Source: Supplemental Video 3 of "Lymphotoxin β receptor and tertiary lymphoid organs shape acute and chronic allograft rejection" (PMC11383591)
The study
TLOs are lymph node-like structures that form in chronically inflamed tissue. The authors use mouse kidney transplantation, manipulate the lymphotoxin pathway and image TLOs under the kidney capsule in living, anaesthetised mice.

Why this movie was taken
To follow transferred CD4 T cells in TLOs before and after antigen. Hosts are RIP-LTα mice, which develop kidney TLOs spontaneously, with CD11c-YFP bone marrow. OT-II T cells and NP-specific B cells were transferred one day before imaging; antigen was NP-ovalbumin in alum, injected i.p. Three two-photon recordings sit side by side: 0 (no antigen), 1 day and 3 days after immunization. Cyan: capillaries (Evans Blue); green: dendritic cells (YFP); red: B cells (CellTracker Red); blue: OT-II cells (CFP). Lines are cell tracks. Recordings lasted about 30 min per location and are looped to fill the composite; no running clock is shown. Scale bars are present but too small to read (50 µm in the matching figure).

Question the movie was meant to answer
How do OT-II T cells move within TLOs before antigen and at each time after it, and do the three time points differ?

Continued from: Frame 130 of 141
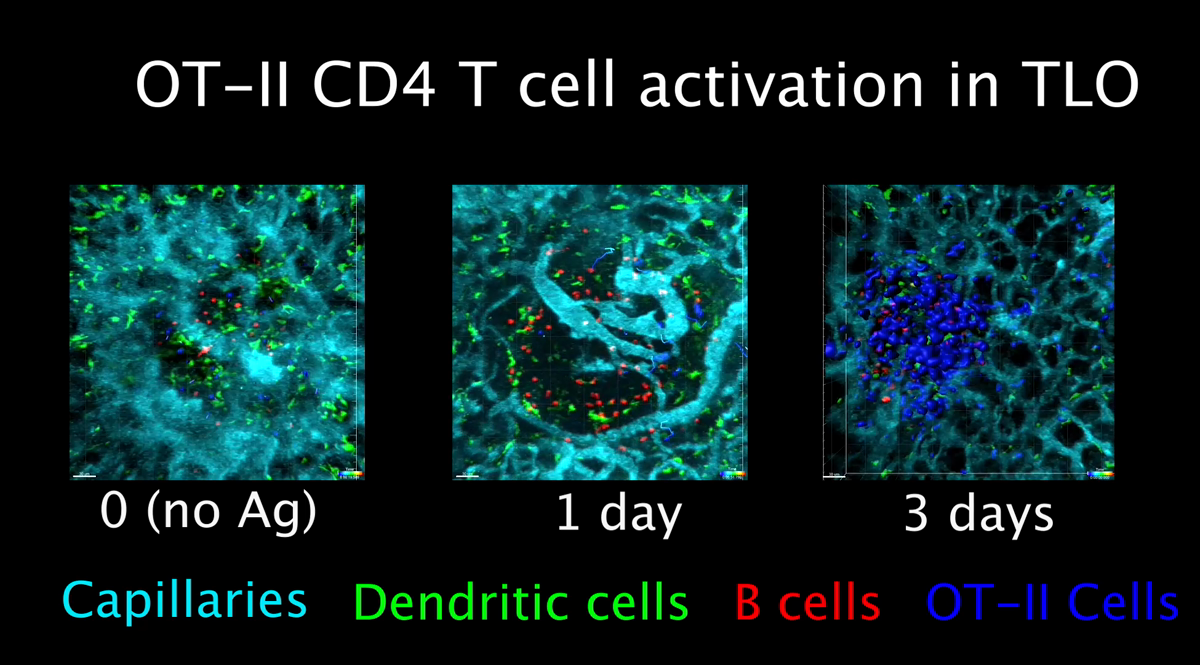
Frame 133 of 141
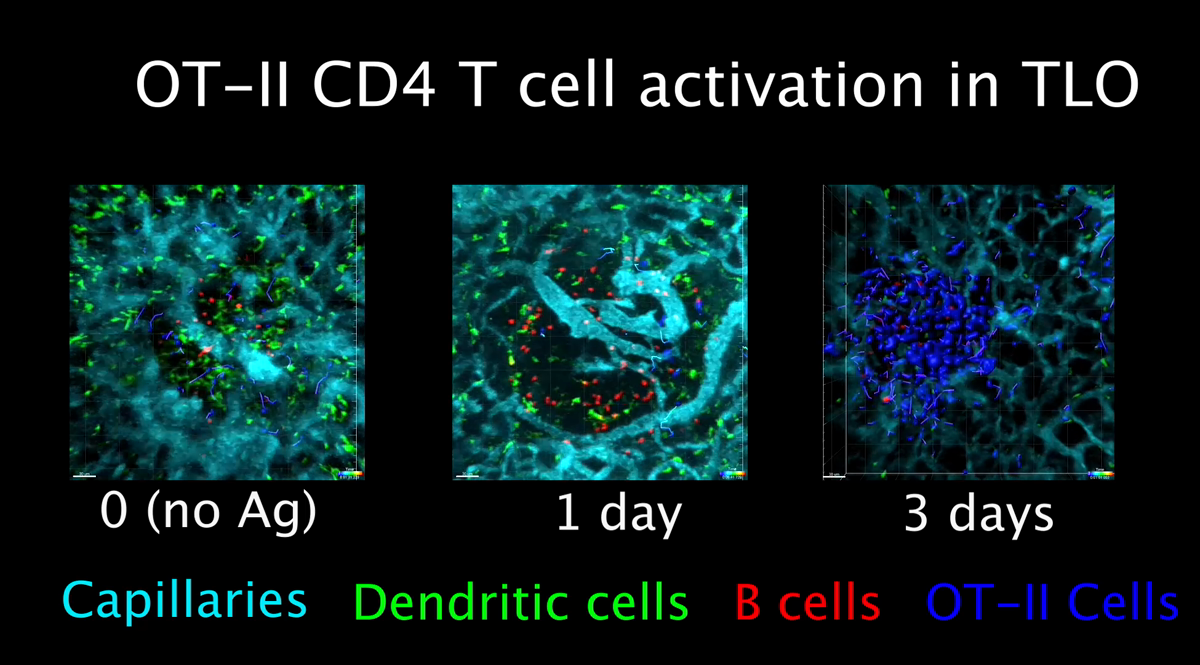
Before antigen, OT-II cells set off again within the first minute or so of the loop. Several thread through the dendritic cell-rich gap beside the bright B cell, two leave its edge roughly side by side, and others bend in a V or turn near capillaries. One OT-II cell in the neighbouring B-cell gap stays local, perhaps in brief contact. The B cells hold their places, so this is crawling. The varied directions suit scanning without a shared chemotactic target.

The longest paths slightly exceed the scale bar by a readout of about 1:20. If the bar is 30 µm, as it seems to read, these cells briefly move faster than 20 µm/min, well above the lymph node average of just over 10 µm/min (PMC4865483) but only as the fastest few; most cells cover less.

At day 3, short tracks reappear mainly around the lower border and flank, with few visible over the solidly drawn core, as in earlier loops. Dendritic cells and vessels dim there together, favouring a depth shift. Day 1 paths lengthen only slightly.

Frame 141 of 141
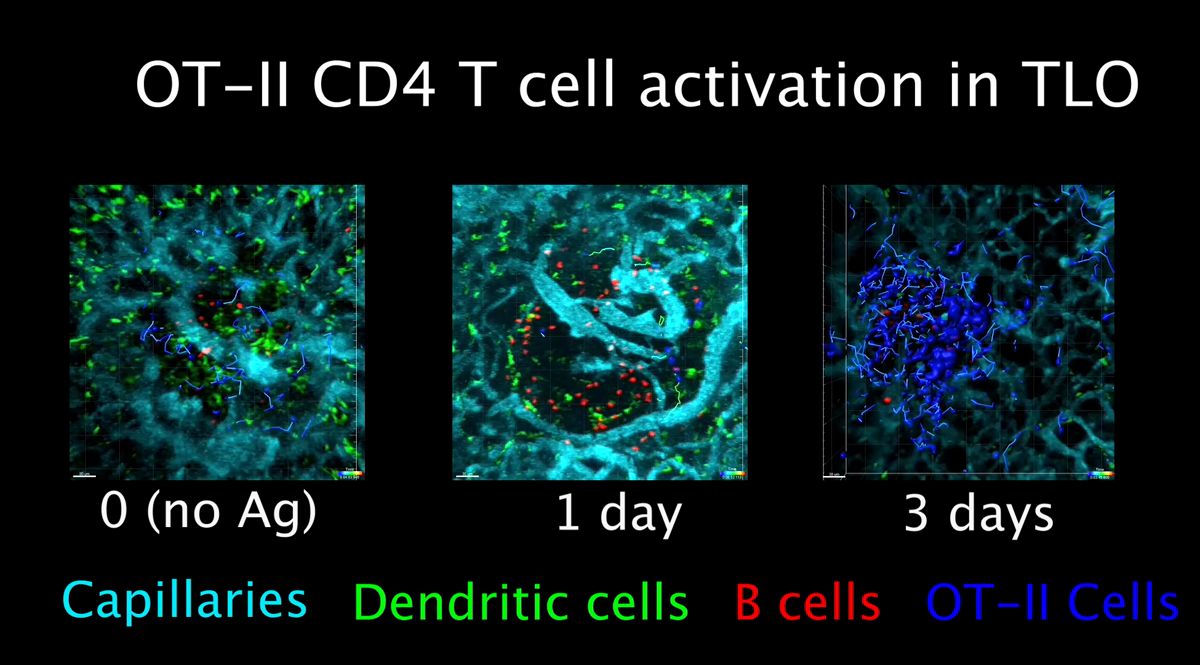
OT-II cells before antigen are still exploring the TLO. Over nearly three minutes by the readout, several bend back or loop near the dendritic cell-rich gap, one arcs around the edge of the neighbouring gap, and others run between capillaries. The B cells nearby hold their places, so this is crawling, as expected of scanning without a stop signal.

At day 1, the cell in the upper gap and one winding beside the outer large vessel keep advancing, while a path near the vessel bend turns back within a small space. Partial restraint by antigen contacts is possible, but not uniform arrest.

At day 3, short paths cross the flank, the lower fringe and parts of the cluster in all directions; fewer show over the opposite core, where solid OT-II bodies cover them. Cells between capillaries at the upper edge make longer arcs. The time points thus differ most clearly in OT-II number and organisation: sparse roaming, then mixed movement, then a dense, locally milling cluster. This fits activation and expansion in the TLO, but neither division nor priming site is shown.

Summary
TLOs under the kidney capsule bring T cells, B cells and dendritic cells together. In lymph nodes, naive CD4 T cells crawl and scan dendritic cells, slow on cognate antigen, then divide and regain motility. Before antigen, sparse OT-II cells roamed throughout, with runs, turns and loops in dendritic cell-rich gaps and among capillaries (frames 3-42, replayed at 44-85 and 87-128). One day after NP-ovalbumin, few OT-II cells were visible. Some stayed near the large vessels, while others drew winding paths (frames 8-54, replayed later), so restraint was at most partial. At three days, a dense OT-II aggregate with interspersed dendritic and B cells held its place. Cells on its flank and lower fringe crawled along short, kinked paths. The core seemed almost trackless, but mainly because its cells are drawn as solid bodies: when these vanished at frames 43, 86 and 129, paths and B cells appeared across much of the core. That thinning was therefore lost rendering, not dispersal. By the on-screen readouts, each loop covers about 14.5-15 minutes, half the stated 30 per location.

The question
Partly. Before antigen, OT-II cells explore widely without settling (frames 8, 26, 133, 141). At day 1, movement is mixed: local crawling beside vessels plus a few longer paths (frames 42, 77, 126), and one cell or pair that holds its place throughout. At day 3, many OT-II cells mill within and around a stable aggregate along short paths, while some outside it make longer arcs (frames 86, 108, 141). The three sites differ clearly in OT-II number and organisation. Movement differs less: for cells that could be followed, median displacement over two minutes was about 8 µm before antigen, 6 µm at day 1 and 8-9 µm outside the day 3 cluster, with overlapping ranges and assuming a 30 µm scale bar. A small day 1 slowing is possible but not established. Arrest in the core is unsettled, because bodies cover the tracks, signals fade, loops replay the same data and each condition shows one site.

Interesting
1. Day 3 OT-II cells crawl individually, inside the aggregate as well as at its edge, while it keeps its outline (frames 43, 86, 129). Chemokines, stroma or antigen-presenting cells may retain them. I am confident of the pattern, not the cause. Photoconverting the cluster, with CCR7 or MHC II blockade, would measure exit.

2. At day 3, B cells lie mostly toward the flank and lower border, offset from the densest OT-II cells but overlapping them (frames 1, 130). The companion B-cell movie of the same site shows this offset with OT-II bodies removed, and B cells crawling among the OT-II cells. This could be T cells meeting B cells at a T/B border. I am fairly confident of the offset, less of its meaning. Staining for Bcl6 and CXCL13 and measuring T-B contact times would test it.

3. At day 1, OT-II cells appear repeatedly beside the large vessels and seem to gather at a bend by the loop's end (frames 54, 85, 108). They may be entering there or meeting perivascular dendritic cells. My confidence is low to moderate, with few cells and possible depth shifts. PNAd staining, blocking entry with anti-CD62L, and non-specific control T cells would separate these.

